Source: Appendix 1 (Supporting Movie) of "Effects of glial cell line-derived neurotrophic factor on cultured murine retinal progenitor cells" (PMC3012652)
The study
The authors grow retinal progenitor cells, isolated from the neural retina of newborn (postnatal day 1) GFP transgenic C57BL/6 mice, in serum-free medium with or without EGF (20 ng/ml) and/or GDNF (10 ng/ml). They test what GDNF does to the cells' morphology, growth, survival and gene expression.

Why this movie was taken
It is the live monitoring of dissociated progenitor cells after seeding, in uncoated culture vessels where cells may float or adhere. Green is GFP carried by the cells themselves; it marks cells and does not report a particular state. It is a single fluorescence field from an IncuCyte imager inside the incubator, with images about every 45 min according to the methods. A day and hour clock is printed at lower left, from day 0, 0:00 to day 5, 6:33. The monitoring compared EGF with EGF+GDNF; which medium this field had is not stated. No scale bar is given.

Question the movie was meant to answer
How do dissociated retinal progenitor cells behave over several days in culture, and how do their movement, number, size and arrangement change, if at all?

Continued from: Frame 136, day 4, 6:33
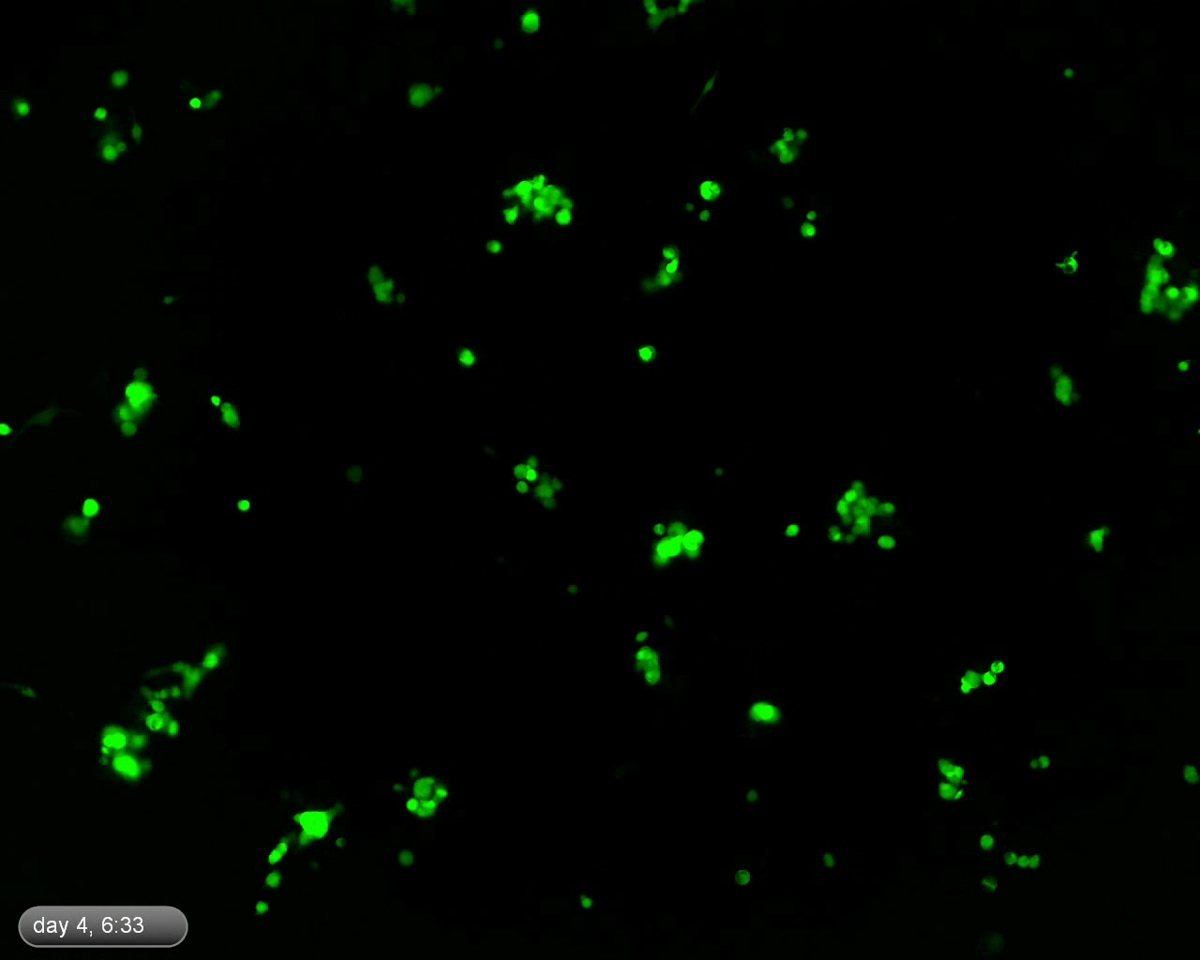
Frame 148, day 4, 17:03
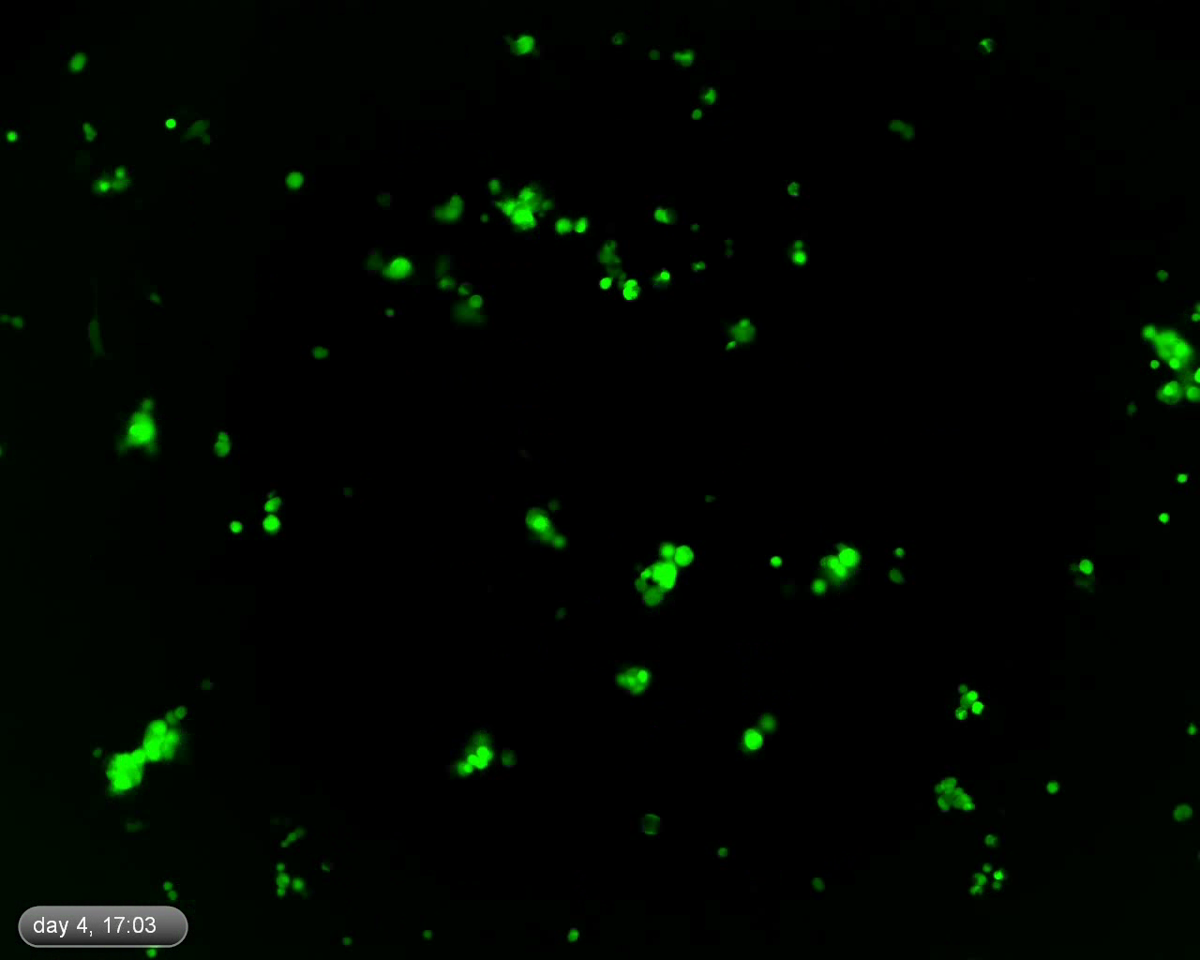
The chain-like bridge at lower left has contracted into a larger joined mass, showing that progenitors can convert stretched contacts into sustained cohesion. Its three linked groups drew together by 9:33, relaxed into two lobes joined by a narrower stretch by 11:03, and by 17:03 form a dumbbell with a bright waist. Cadherin contacts probably held while actomyosin tension shortened the chain; incomplete rounding suggests substrate grip or crowding still resists full fusion. The right-of-centre grape-like cluster also tightened.

The bottom group pulled in its trailing cells, briefly extended a fine process at 8:03, then compacted and moved toward the lower left. No image was taken between 14:48 and 17:03, the field shifted, and the upper bodies in particular changed places. The bottom group's absence at 17:03 therefore cannot be read as death, and the upper rearrangement probably reflects drift of weakly attached cells. A far-left spindle stayed elongated.

Some cells died or detached before that pause. A bright upper-central cell rounded, became speckled at 14:03 and was gone by 14:48, as in lysis. At upper right, a single cell that had kept its place since the first hours, without dividing or joining a group, vanished between 11:48 and 12:33. At far left, a large GFP-poor bubble bulged beside a bright cell from 10:18. Division remains unresolved here.

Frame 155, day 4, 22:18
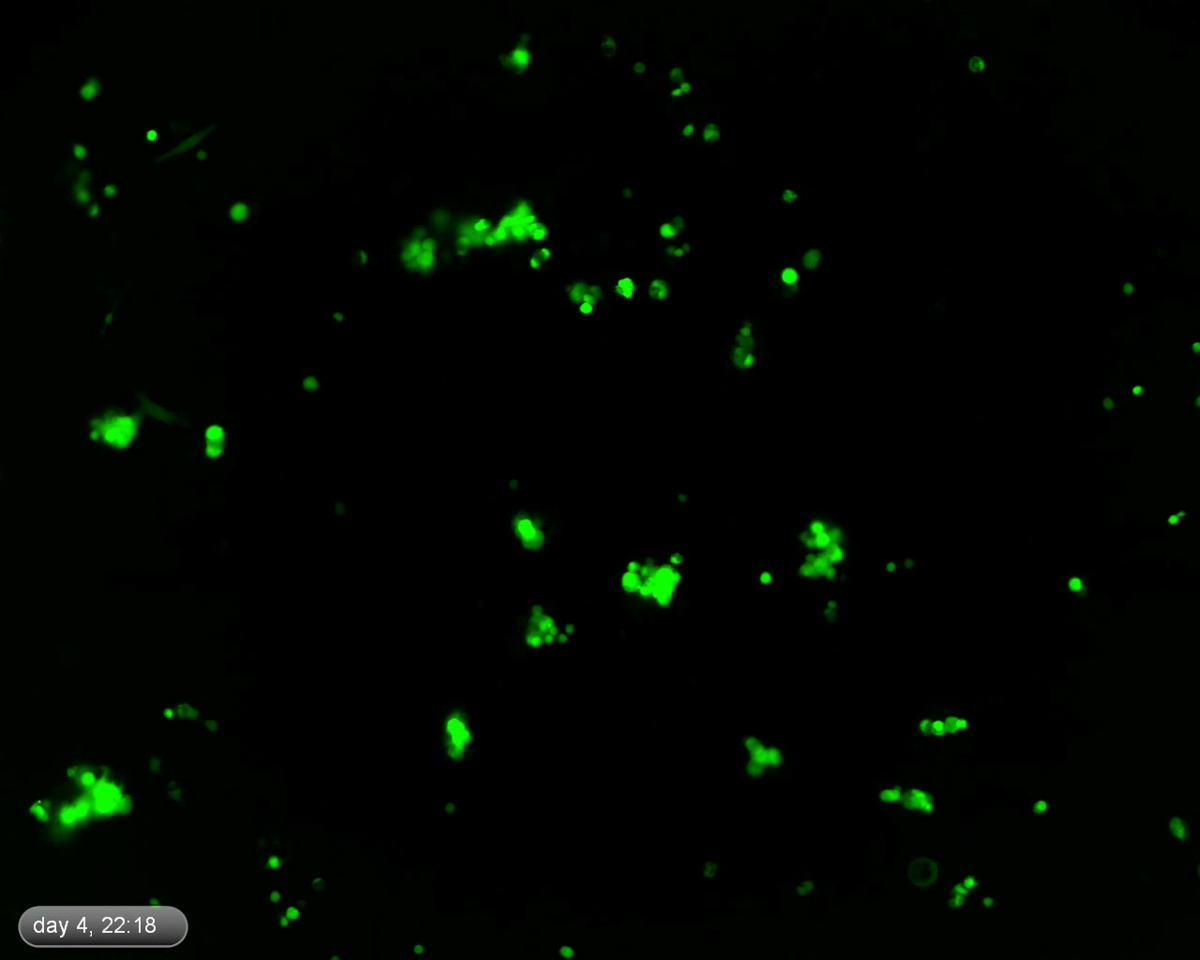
The progenitor groups keep their contacts while changing shape. The lower-left dumbbell pivots about its waist from 18:33, compacts by 20:48, then stretches into a lumpy mass without splitting. Strong contacts probably hold its core, whereas a few dim cells left its end by 18:33 and stayed apart. In the upper field, dim groups drew in beside the large upper-centre mass from 20:48 and now form an almost continuous row. The right-of-centre mass instead reopened.

A spindle with several processes crawled to the left mass and now lies against it, perhaps a glial-like cell using the plastic for traction. Left of centre, neighbouring bodies met by 19:18 and tightened; the resulting stacked pair came from aggregation, so a two-lobed shape alone is poor evidence of division.

Several cells look to be dying. The lone bright cell left of centre, which had stayed in place since day 1 without dividing or joining a group, gained a GFP-poor hole with small fragments at its edge by 18:33 and was gone by 20:03. A GFP-poor ring cell at the bottom enlarged, drifted sideways and disappeared by 22:18. A second cell, at lower right, became hole-filled by 20:48 and then swelled into another large ring; both existed at 21:33, so they are different cells. Swelling and lysis are plausible for each.

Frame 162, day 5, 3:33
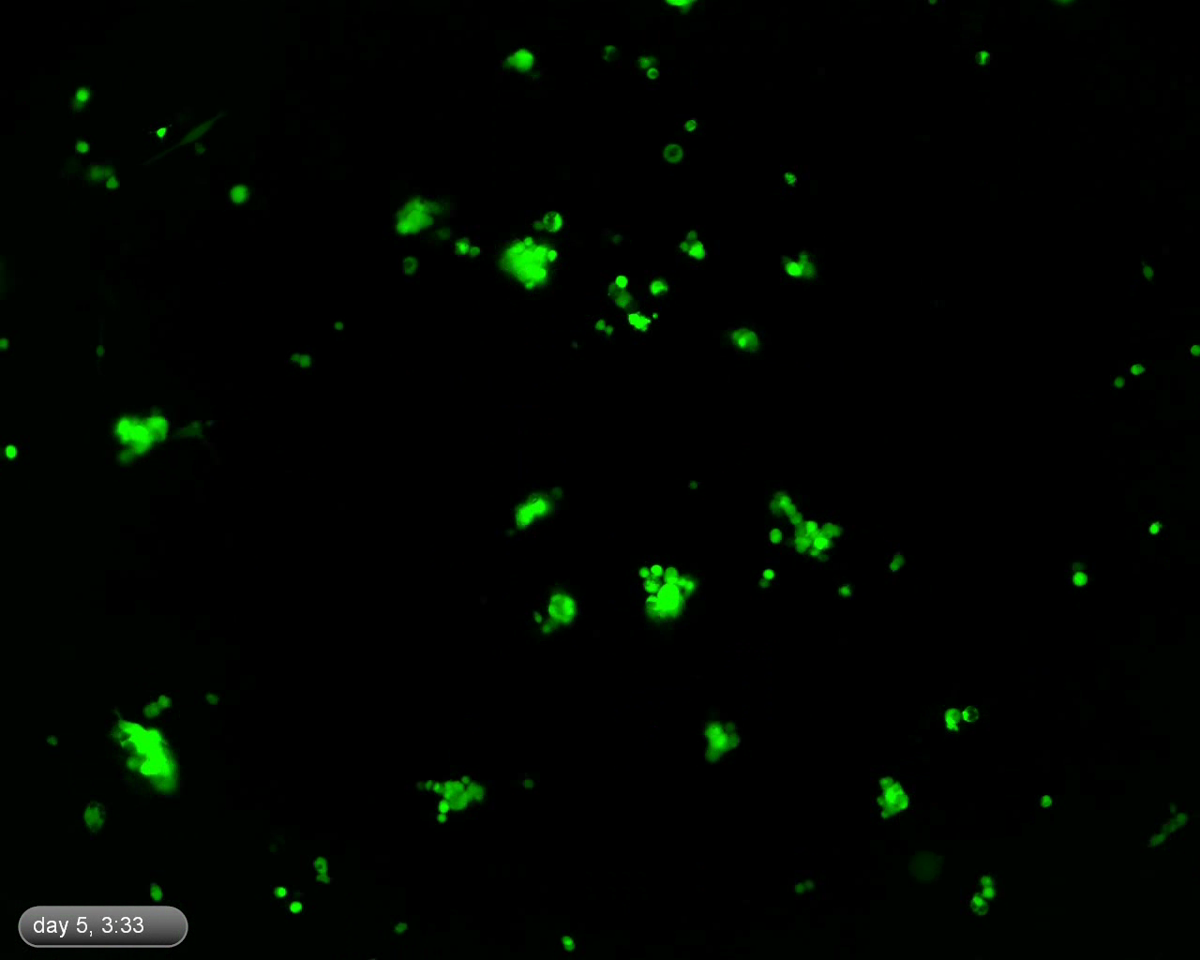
The spindle-shaped cell beside the left mass now appears to help bring progenitors together. It lay between the mass and the stacked pair by 23:48; by day 5, 1:18 all three formed a bridge, and by 2:48 the pair had joined the mass, leaving the dim cell outside with several processes. It probably gripped the plastic and both partners while contractility shortened the bridge, although the pair's own crawling could suffice.

Elsewhere cohesion remains selective. The lower-left mass swung round and compacted without splitting, and a lower-right row drew into a rounded cluster. The upper-centre row broke by 23:48, reconnected briefly through dim cells at 2:03, then parted as its main mass rounded, so that row was only a transient contact. The group to the right of the lower-left mass opened into many small rounded cells; division is not resolved.

The large lower-right ring became a faint, even disc by 0:33 and has stayed in place since. Its neighbours remain sharp, so swelling with loss of GFP and then a lingering remnant is likelier than defocus.

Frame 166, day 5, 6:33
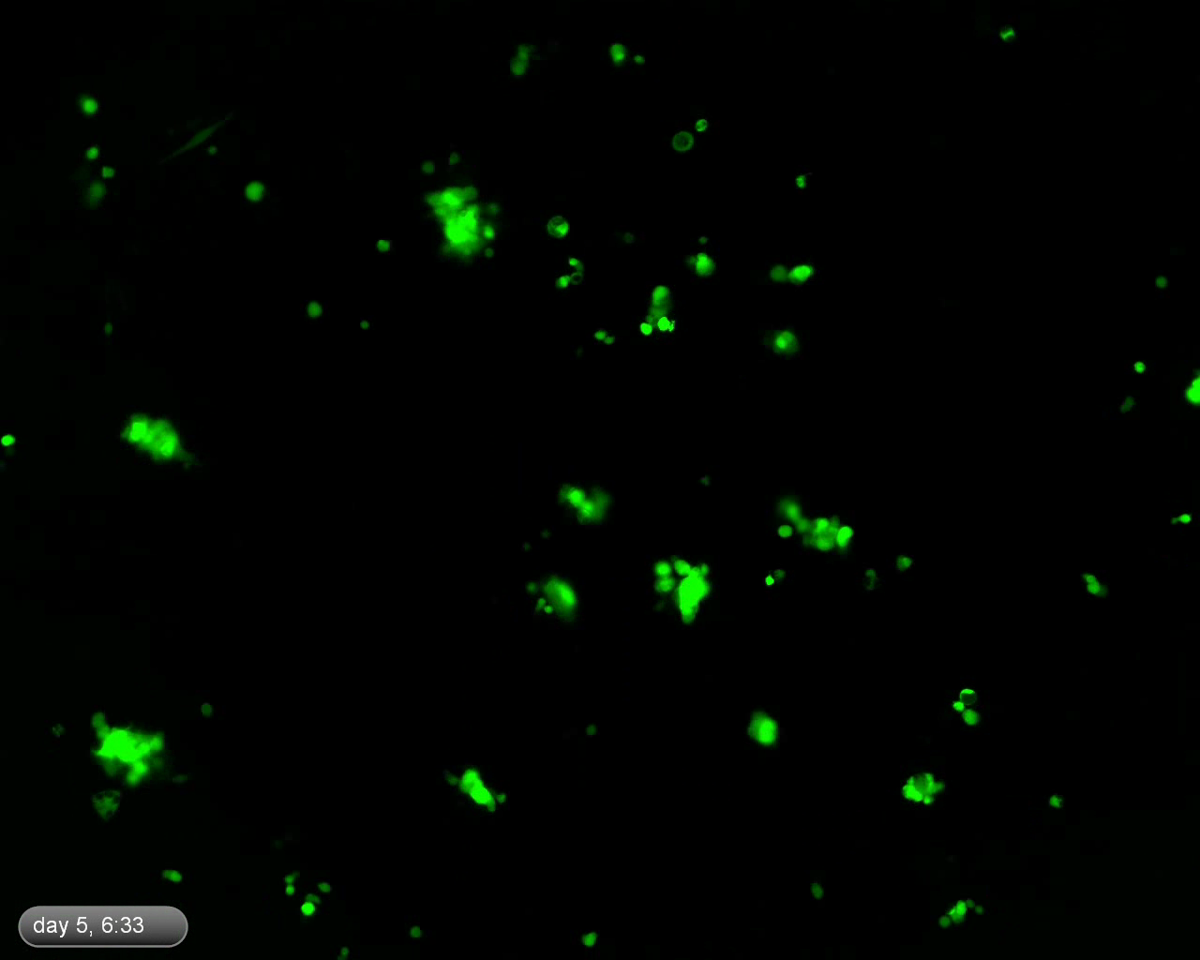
At day 5, 6:33 the progenitors are still merging and remodelling. In the upper centre, the large mass and the smaller group to its left closed their gap from 4:18 to 5:48 and formed one lobed mass by 6:33. The hole-filled cell beside them kept its place, so crawling or contractility is likelier than flow, followed by cadherin adhesion. If this is the row partner that parted earlier, that separation was not final.

The left mass has lengthened as the dim cell with processes disappeared as a separate body, leaving a dim tail; that cell probably now lies against or under it. The bottom group drew from scattered cells into a short rod by 5:48, whereas the right-of-centre mass tightened then and reopened.

The diffuse lower-right disc, in place until 5:48, is gone at 6:33, consistent with a dead cell's remnant breaking up or drifting off.

Over five days, dispersed cells became fewer, larger, labile groups, largely by aggregation. A few isolated cells probably divided, but still, isolated cells vanished far more often, and the area covered by GFP has stayed roughly level since day 1. Growth is therefore not evident in this field, and GDNF's effect cannot be judged here.

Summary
Dissociated retinal progenitors rebuild contacts through a contest between cohesion, probably cadherin adhesion and cortical tension, and forces that pull groups apart, probably crawling and grip on the plastic. At day 0, 0:00 they were mostly single, rounded cells, about 200 separate bodies. By 15:45 a few were motile and pairs formed and loosened; by day 1, 7:30 many were in small groups, and by 20:15 groups were merging with groups and about 90 bodies remained. Several masses tightened and rounded by day 2, 6:45, but compaction was reversible: masses opened into grape-like clusters around day 3, 1:18 to 2:03, and many had tightened again by 7:18. From day 3, 17:03, spindle-shaped or process-bearing cells suggested local substrate attachment. On day 4 a lower-left group stretched into a chain-like bridge (6:33), then contracted into a joined mass (17:03). A few isolated cells split into equal pairs, and more swelled, fragmented or vanished in place. At day 5, 6:33 large, irregular masses coexisted with single cells and small groups, about 70 bodies in all, and remodelling continued to the last image at 14:03.

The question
The movie answers partly. Movement and arrangement are clear: single cells moved little at first and about three times as far per image on day 1, and dispersed cells became fewer, larger groups by crawling, contact and merging, while groups also stretched, opened and split (day 3, 9:33; day 4, 6:33). Group size rose, largely by aggregation. Exact cell number is unresolved because cells overlap within masses and some masses enter or leave. Gains and losses are partly visible among isolated cells: single cells became lasting pairs with no close neighbour beforehand at day 0, 7:30; day 1, 3:00; and day 3, 5:03 and 7:18. A search for still, isolated cells that disappeared in place found 25, against 2 that appeared in place. Some may have detached rather than died. GFP-covered area rose by about 40 per cent in the first day and a half, then stayed roughly level, so sustained growth is not evident. Cell size is unresolved because the first image is coarse, although dying cells swelled. No images were taken at day 2, 21:00 to 23:03 and day 4, 14:48 to 17:03, and the field shifted; arrivals and disappearances then cannot be interpreted. With one field and unstated medium, GDNF's effect cannot be judged.

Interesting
Reversible compaction: groups repeatedly tightened and loosened, one mass twice within about eight hours on day 2. In other work, neural progenitors held together in an optical trap adhered within about 5 s, and aggregates were not expected to fall apart through shaking or heat alone (PMC3367915), so opening here probably needs active pulling or regulated adhesion, although focus contributes. Confidence is high for the shape changes, low for the mechanism. Cadherin-blocking antibody or myosin inhibition with 3D imaging would test it. Mixing two differently labelled populations would show how far spheres are non-clonal.

Bridging and departing cells: a spindle crawled to the left mass by day 4, 22:18, and lay in the bridge before a neighbouring pair joined by day 5, 2:48; a spindle emerged from this mass again by 14:03. On day 3 small cells joined the lower-left mass and left it within hours, trailing a strand. Glial-like cells might pull progenitors together. Confidence is moderate for the association, low for identity and causation. Glial and progenitor staining after imaging, traction measurement and laser ablation of the bridging cell would test it.

Hollow cells and loss: several GFP-poor, hole-filled cells swelled, paled and vanished (day 3, 0:33 to 1:18 and 7:18 to 8:48; day 4, 18:33 to day 5, 6:33), and two cells that had stayed single and still for days disappeared on day 4. Vacuolation followed by lysis fits best, with good confidence in swelling and GFP loss and moderate confidence in death. Loss of solitary cells may mean that contact supports survival, but this is a guess. Membrane dye, propidium iodide, caspase reporter and dextran uptake would distinguish the routes.

